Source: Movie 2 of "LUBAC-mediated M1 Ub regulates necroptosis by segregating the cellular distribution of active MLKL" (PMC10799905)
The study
The authors study necroptosis, a form of programmed cell death that uses the protein MLKL, in human cells, and test what the ubiquitin ligase complex LUBAC does in it. They use cell lines and primary human pancreatic organoids (hPOs) grown from the pancreatic duct of one donor.

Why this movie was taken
It is part of the organoid experiments. hPOs, spheres of a single cell layer around a liquid-filled lumen, were grown in gel for 3 to 5 days before treatment. Four panels, left to right: UT, untreated; BiE, Birinapant (20 µM, a Smac mimetic) plus Emricasan (10 µM, a pan-caspase inhibitor); BiE+Hoi, the same after pre-treatment with HOIPIN-8 (30 µM, inhibits the LUBAC subunit HOIP); BiE+NSA, the same after pre-treatment with necrosulfonamide (10 µM, inhibits MLKL). Brightfield, no fluorescent marker; imaged as Z-stacks (the display looks like a projection). One image every 30 min; the legend gives 23.5 h in total, but the last usable frame here reads 17.5 h. Scale bars 250 µm, drawn at different lengths in different panels.

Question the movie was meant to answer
Do the shape and size of the organoids change over time under each treatment, and do the panels differ?

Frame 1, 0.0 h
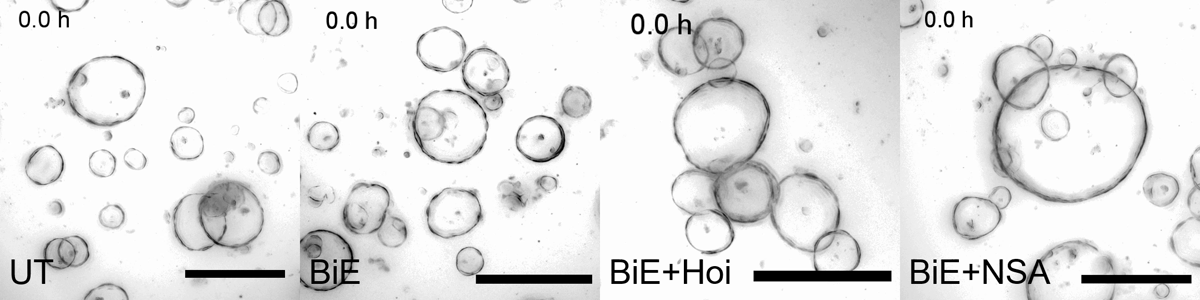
Each hollow sphere is a miniature pancreatic duct: one layer of epithelial cells, sealed by junctions, around a liquid-filled lumen. In other human pancreatic ductal organoids, ion and fluid secretion into the lumen raises its pressure and inflates the cyst (PMC10307727). Size and roundness therefore report whether the cells still secrete and hold a seal, so death of enough wall cells should let the sphere leak and collapse.

The treatment aims to cause that death. Birinapant removes cIAPs, freeing RIPK1 to form death complexes; Emricasan blocks the caspase-8 that would otherwise cause apoptosis and cleave RIPK1 and RIPK3. RIPK3 can then phosphorylate MLKL, which permeabilises the plasma membrane. No TNF is listed, so any trigger is probably made by the cells themselves. HOIPIN-8 tests whether LUBAC's linear ubiquitin chains matter, and necrosulfonamide whether MLKL does.

At 0 h the epithelia look healthy in all four groups: most organoids are round and taut, with thin continuous walls and clear lumens. Dark clumps inside some are probably shed cells. One ragged cluster in BiE and one dark, lumenless mass overlapping two large untreated spheres already look collapsed, so neither can count as a later response. Overlapping outlines probably reflect organoids at different depths. Starting sizes vary widely, including one very large BiE+NSA sphere about 330 µm across, so each organoid is best compared with itself.

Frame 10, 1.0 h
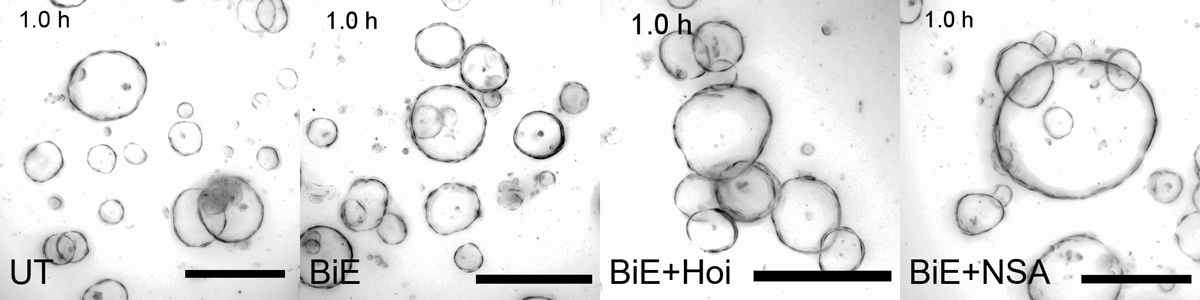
The epithelia still hold their seal and internal pressure in all four groups: walls remain continuous, lumens stay open, and no organoid collapses. Shape and, slightly, size do change. Within the first half hour the largest BiE+Hoi organoid flattens along parts of its wall, and the very large BiE+NSA one becomes more angular. Some small untreated and BiE organoids also become mildly angular, so this is not a specific drug effect. It probably reflects the wall and surrounding gel settling after handling, warming or medium addition, though the larger deformations in the two inhibitor groups could also reflect their bigger organoids.

Over the full hour the central BiE sphere and the BiE+NSA giant each gain about 4% in mean diameter, and small untreated organoids up to about 6%. The giant enlarges as much in the second half hour as in the first, which suggests that fluid is also entering the lumens.

The lack of collapse in BiE fits the known order of events. In other cells, Smac mimetics degrade cIAPs within minutes, but RIPK1–RIPK3 assembly and MLKL activation usually take hours. Brightfield cannot show whether those steps have begun, and neither inhibitor's protection can be judged yet.

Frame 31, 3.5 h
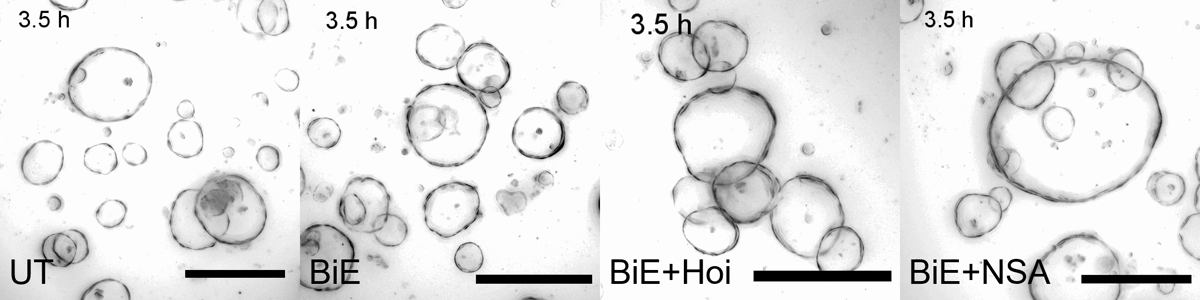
The epithelia are still sealed and probably still secreting, because organoids enlarge in all four groups. Small untreated organoids gain most, about 10–17% in diameter since 1 h, whereas the largest untreated, central BiE, largest BiE+Hoi and giant BiE+NSA spheres gain about 4–7%, the giant becoming more oval. Even 5% in diameter means roughly 15% more volume if a sphere stays round. Since untreated organoids lead, this is probably ordinary fluid secretion into the lumen, perhaps helped by cell spreading or division, with gel and neighbours limiting expansion in some directions. This makes settling alone a weaker explanation for the earlier widening.

BiE organoids keep continuous walls and open lumens, so 3.5 h of treatment has not killed enough cells to break the barrier. Scattered deaths or early RIPK1–RIPK3–MLKL signalling could be under way unseen. The ragged BiE cluster even becomes tidier: its separate lobes merge into one smooth-edged, heart-shaped body by 3.5 h, which suggests living, adhesive cells.

Within the giant BiE+NSA outline, a drop-shaped body about 20 µm across, joined by a thin strand to a neighbouring organoid until 2.5 h, becomes round at 3 h as the strand disappears. It is probably a shed cell or small clump coming loose, and one such body says nothing about the drug. With no BiE collapse, protection by either inhibitor remains untested.

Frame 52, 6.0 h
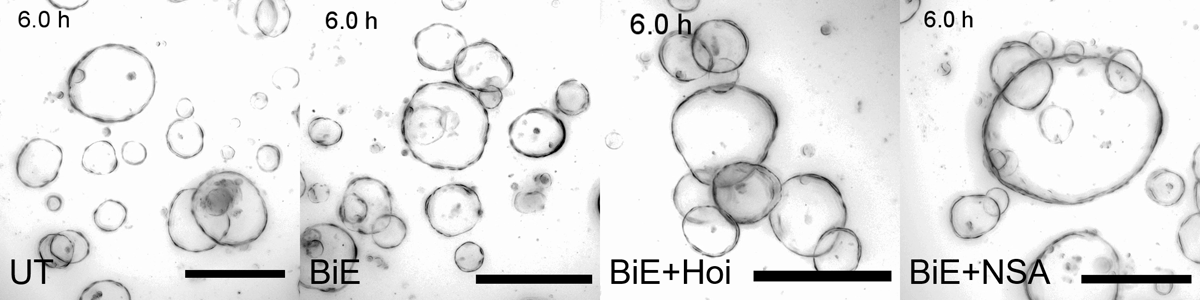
The ductal epithelia remain sealed in all four groups and most keep filling. The central BiE organoid gains another 7% in diameter, roughly a fifth in volume, about as much as untreated organoids, so 6 h of treatment has not yet cost it lumen pressure.

The liveliest cells are in the once ragged BiE cluster, which turns and reshapes from one half hour to the next: a heart-shaped body becomes a compact oval, then a broader, pale body with a smooth thin rim by 6 h. Its cells probably still adhere and pull on one another through actomyosin, although passive turning in loose gel could contribute. It looked collapsed at the start, but this reorganisation argues against wholly dead tissue.

A few small BiE organoids look less taut. One beside the cluster, a clear ring about 37 µm across at the start, now encloses a compact dark core, and another becomes irregular. This could be early fluid loss or ordinary variation, and cannot yet be assigned to MLKL. The small rounded body within the giant BiE+NSA outline fades from 4.5 h and is gone by 5 h, as expected if a shed cell broke up or drifted out of view. The ring-shaped object nearby, about 70 µm across, is a separate small organoid that keeps its lumen.

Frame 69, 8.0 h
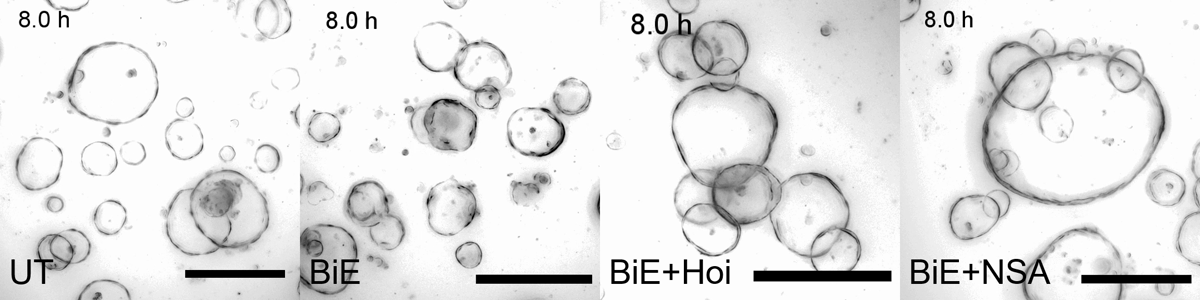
The barrier now fails in BiE. The central organoid stays full until 6.5 h, then shrinks to about 60% of its diameter by 8 h, which would mean a loss of roughly four-fifths of its volume if it stays near-spherical. The steady deflation over 1.5 h suggests fluid leaking through gaps while the released wall recoils, by elasticity and perhaps actomyosin. As tension falls, the wall buckles, thickens and darkens. The pale sphere overlapping it stays in place, so it is a separate, still-inflated organoid at another depth.

A second BiE organoid shrinks more slowly, and a third dents and loses roundness by 8 h, so response times vary between organoids.

Untreated, BiE+Hoi and BiE+NSA organoids remain inflated. This is the first difference fitting LUBAC- and MLKL-dependent necroptosis, with lysed cells probably breaching the epithelium. Brightfield does not show the deaths themselves, however, and cyst-like organoids can also deflate spontaneously; re-inflation would favour that alternative.

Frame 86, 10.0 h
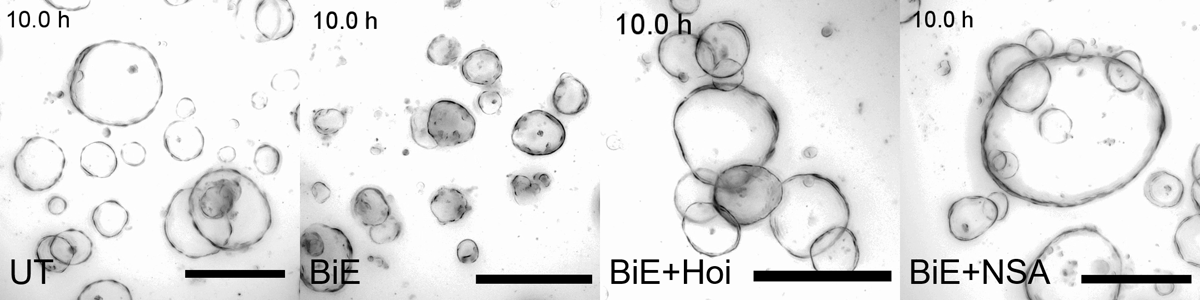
The barrier failure spreads through BiE, one organoid at a time. Of the two touching spheres above the central organoid, one shrinks mainly between 8.5 and 9.0 h, and its neighbour deflates progressively from about 9 to 10 h. Below the centre, another organoid loses roundness along a dark, ragged side of its wall, then collapses between 9.5 and 10 h. These three end at roughly 65–80% of their starting diameter, and less of the size they had reached before failing, so at least half of their lumen fluid has probably escaped. Distortion followed by rapid deflation suggests that wall damage builds up until the seal gives way. The spread in timing probably reflects differences in death signalling or wall strength.

The central organoid does not re-inflate over 2 h, which weakens the idea of spontaneous rupture and resealing. Not every BiE epithelium has failed: the organoid to its right is misshapen but keeps an open lumen.

Untreated organoids keep filling, and the dark mass overlapping the large untreated spheres now resembles a small hollow cyst with a clear rim, so healthy compact tissue can probably reopen a lumen. The BiE+Hoi and BiE+NSA organoids stay inflated but have stopped growing: the largest of each holds its size from 8 to 10 h. The repeated BiE collapses strengthen the case for LUBAC- and MLKL-dependent necroptosis, although protected organoids might simply take longer to fail.

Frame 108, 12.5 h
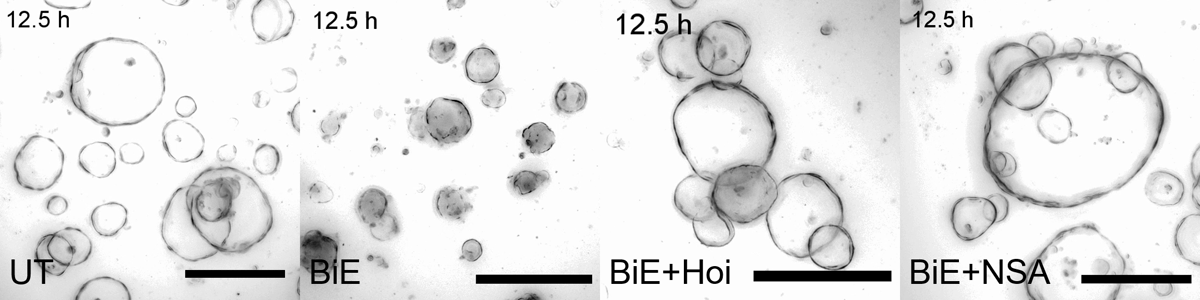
The BiE epithelia now fail almost throughout the group. The misshapen organoid right of centre, still open at 10 h, shrinks from about 10.5 to 12 h to roughly two-thirds of its diameter, ending dense and ragged. Its upper neighbour deflates too, mostly by 11 h. Left of centre, one wall folds into its lumen at 10.5 h before the body compacts, as expected when lost pressure leaves too much wall for the remaining volume. The large corner organoid collapses and darkens between 10 and 12 h, and the pale sphere behind the central one loses its clear outline.

None of the large collapsed organoids re-inflates, so enough of their cells are probably dead or leaky to prevent resealing.

Untreated and BiE+NSA organoids stay inflated. One lower BiE+Hoi organoid keeps its size until 11.5 h, then loses about a quarter of its diameter within an hour, around 60% of its volume if near-spherical, while its wall stays smooth. This abrupt leak resembles the BiE failures several hours later, so protection there may be incomplete, or it may be spontaneous. Small organoids also survive in both inhibitor groups, making size a weaker explanation and supporting dependence on LUBAC and MLKL.

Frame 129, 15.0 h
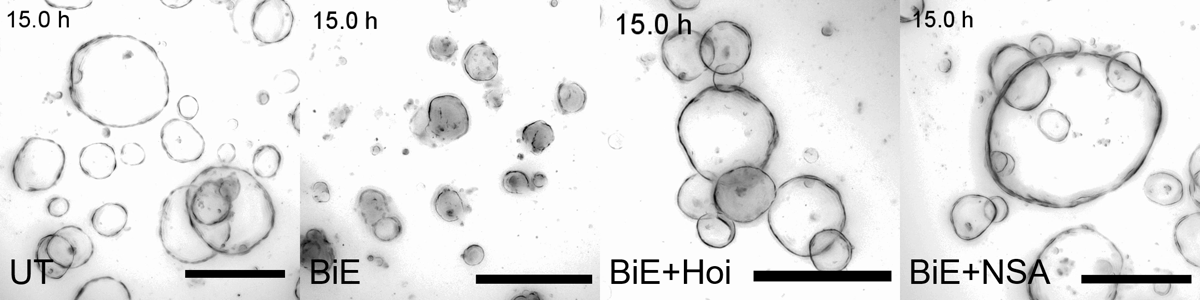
Most BiE epithelia have lost their seal, but a little of the surviving tissue now closes up again. The small organoid below the deflated pair shrinks from 13 h and is a ragged remnant by 14.5 h, so late failures continue even in small spheres. In contrast, a pale lower-left organoid whose wall was ragged at 11–12.5 h regains a smooth, continuous outline from 13 h and is a round ring about 60 µm across by 15 h, smaller than its 75 µm peak. Living cells have probably closed the gaps, as ductal epithelium can, although a change in the layer seen could contribute.

At lower right, the former lobed cluster and the small organoid beside it, which overlapped around 13 h, move apart again by 14 h; they were always two bodies. The small one, a dark core for hours, clears into a thin-walled ring by 14.5–15 h, a second hint of a reopening lumen. A larger collapsed organoid develops a crease across its wall, as slack or contracting epithelium would. Barrier failure therefore does not mean that every cell is dead.

Untreated and BiE+NSA organoids mostly keep open lumens, and the main BiE+Hoi spheres stay inflated although a few narrow slightly. However, one small untreated organoid shrinks from about 46 to 34 µm and darkens between 12.5 and 14.5 h, so occasional collapse also occurs without drugs. The contrast with widespread BiE failure still supports LUBAC- and MLKL-dependent damage.

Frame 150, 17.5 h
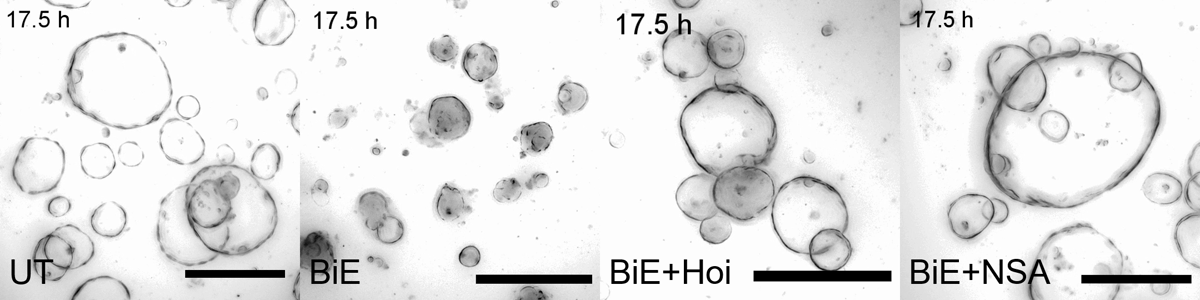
HOIPIN-8's protection is now visibly incomplete. One of the two touching spheres above the largest BiE+Hoi organoid holds nearly its size until 16 h, then falls to about three-quarters of its 15 h diameter by 17.5 h, a loss of roughly 60% of its volume if near-spherical. Its lumen darkens but its wall stays smooth and round, suggesting leakage while elastic or contractile cells take up the slack, rather than breakup. A small lower neighbour also shrinks again, and the largest organoid narrows slightly as a fold appears in its lower wall. These late failures suggest that blocking HOIP delays or reduces damage; incomplete inhibition, another death route or spontaneous leakage could also explain them.

The large BiE organoids do not recover, but two small ones keep the rounded walls they regained: the pale lower-left ring, and the little lower-right body, whose dark core has given way to a lumen as clear as at the start. The neighbouring former cluster changes from a dense body into a pale, thin-walled sac with a dark clump at one side, then looks less regular at 17.5 h. It could be partly reopening or degenerating.

Most untreated and BiE+NSA epithelia remain inflated, which still supports MLKL-dependent barrier failure. The largest untreated sphere is still enlarging while the BiE+NSA giant is not. This one field cannot rank the two inhibitors.

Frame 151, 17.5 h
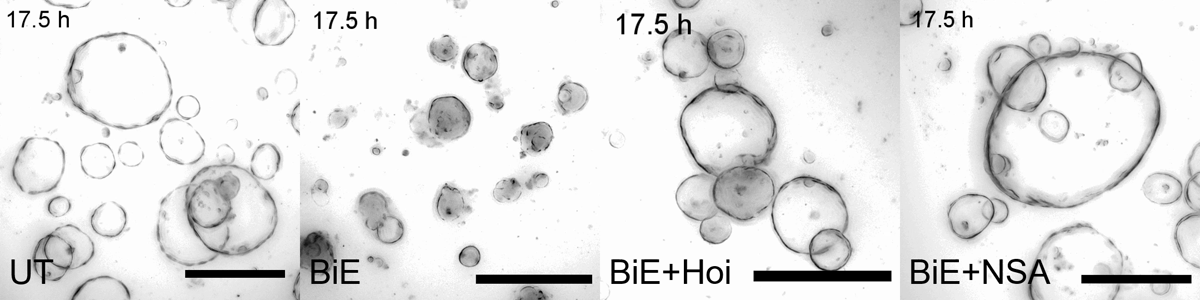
The epithelia show no further change, because this frame carries the same 17.5 h clock as the last one and repeats the same state. No biological time has passed, so the stillness says nothing about whether death or leakage has stopped.

At this endpoint, most BiE organoids are small, dense bodies without a clear lumen, apart from a few small or pale ones with a rounded wall. Most untreated and BiE+NSA organoids keep thin, continuous walls around open lumens; one small untreated organoid is shrunken and dark. Some BiE+NSA lumens contain dark clumps, probably shed or dead cells, but these were already there at the start, and a ductal wall can lose scattered cells and stay sealed if neighbours close the gaps. BiE+Hoi lies in between, with its largest spheres open but a few smaller ones shrunken or darkened.

This pattern fits barrier failure that needs MLKL and is at least delayed by blocking HOIP. Whether HOIPIN-8's protection would last to the 23.5 h in the legend cannot be judged here.

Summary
Each organoid is a sealed ductal epithelium, probably kept inflated by fluid secreted into its lumen. Birinapant frees RIPK1 to signal death; Emricasan blocks the caspases that would divert it to apoptosis, so RIPK3 can activate MLKL, which permeabilises cells.

For about 6 h all four groups stayed mostly sealed and enlarged. In BiE, the central organoid grew from about 156 to 186 µm, then fell to 108 µm, under 60% of its diameter, between 6.5 and 8 h. Others followed separately at 8.5–12.5 h, and a late one at 13–14.5 h. Their walls thickened around lost lumens, as expected when fluid leaks and the released epithelium recoils. The large ones did not recover, but two small BiE organoids regained smooth, round walls around pale lumens from 13–15 h, so some cells survived.

Most untreated organoids stayed open and grew; one small one shrank and darkened at 12.5–14.5 h. BiE+NSA organoids stayed inflated. The main BiE+Hoi spheres also held, but a small one shrank abruptly at 11.5–12.5 h and another between 16 and 17.5 h. Necroptosis is inferred, because brightfield shows barrier failure rather than MLKL activity.

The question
Yes, size and shape changed, and the panels differ. The movie answers this clearly for BiE against the others, but only partly for ranking the inhibitors. At 0 and 3.5 h all groups contain mainly hollow, thin-walled spheres. By 10 h many BiE organoids are shrunken and dark, and by 15 h nearly all are, while most untreated and BiE+NSA lumens remain open through 17.5 h. BiE+Hoi is largely protected, with late shrinkage visible at 17.5 h. In the paper's companion movie, with BV6 instead of Birinapant, drug-treated organoids collapse mostly at 7–10 h and HOIPIN-8-treated ones mostly at 10.5–13.5 h, so there HOIPIN-8 delays failure without preventing it. Together this supports dependence on MLKL and LUBAC activity, within the limits of inhibitor specificity. Necrosulfonamide is also used against gasdermin D (PMC10232970). In TRAIL-treated mouse fibroblasts HOIP's presence, but not its activity, restrains necroptosis (PMC5412822), so LUBAC's role depends on context. One field per condition, unequal starting sizes, no inhibitor-only controls and no frames after 17.5 h leave the strength and duration of protection uncertain.

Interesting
1. *Protected, but no longer growing.* The largest untreated organoid widened by about 37%, roughly 2.5 times its volume, and was still enlarging at 17.5 h. The BiE+NSA giant gained about 15% by 9.5–10 h and then stopped; the largest BiE+Hoi sphere gained about 10% by 8 h and then returned near its starting size. A small BiE+NSA organoid also grew from 64 to 78 µm and shrank back, so size alone is not the reason. Protected cells may secrete less or leak slightly. Low to moderate confidence, because some small untreated organoids also levelled off. Test with inhibitor-only controls, forskolin swelling and lumenal dextran.

2. *Staggered failure.* BiE organoids held for different times, then deflated over one to a few hours, suggesting that each wall tolerates deaths up to a threshold. The timing is clear; the threshold is a guess. Test by imaging a membrane-impermeant DNA dye, junctions and dextran leakage together, with phospho-MLKL staining at fixed times.

3. *Compact tissue that becomes hollow.* A dark mass among the untreated organoids resembles a clear cyst by 10–15 h, and one small BiE body goes from a clear ring to a dark core by 6–9 h and back to a clear ring by 14.5–17.5 h. Survivors might reseal and reopen a lumen even under treatment. Low confidence, because overlap or rotation could mimic this. Test with single Z-planes, a membrane reporter and deliberate puncture.

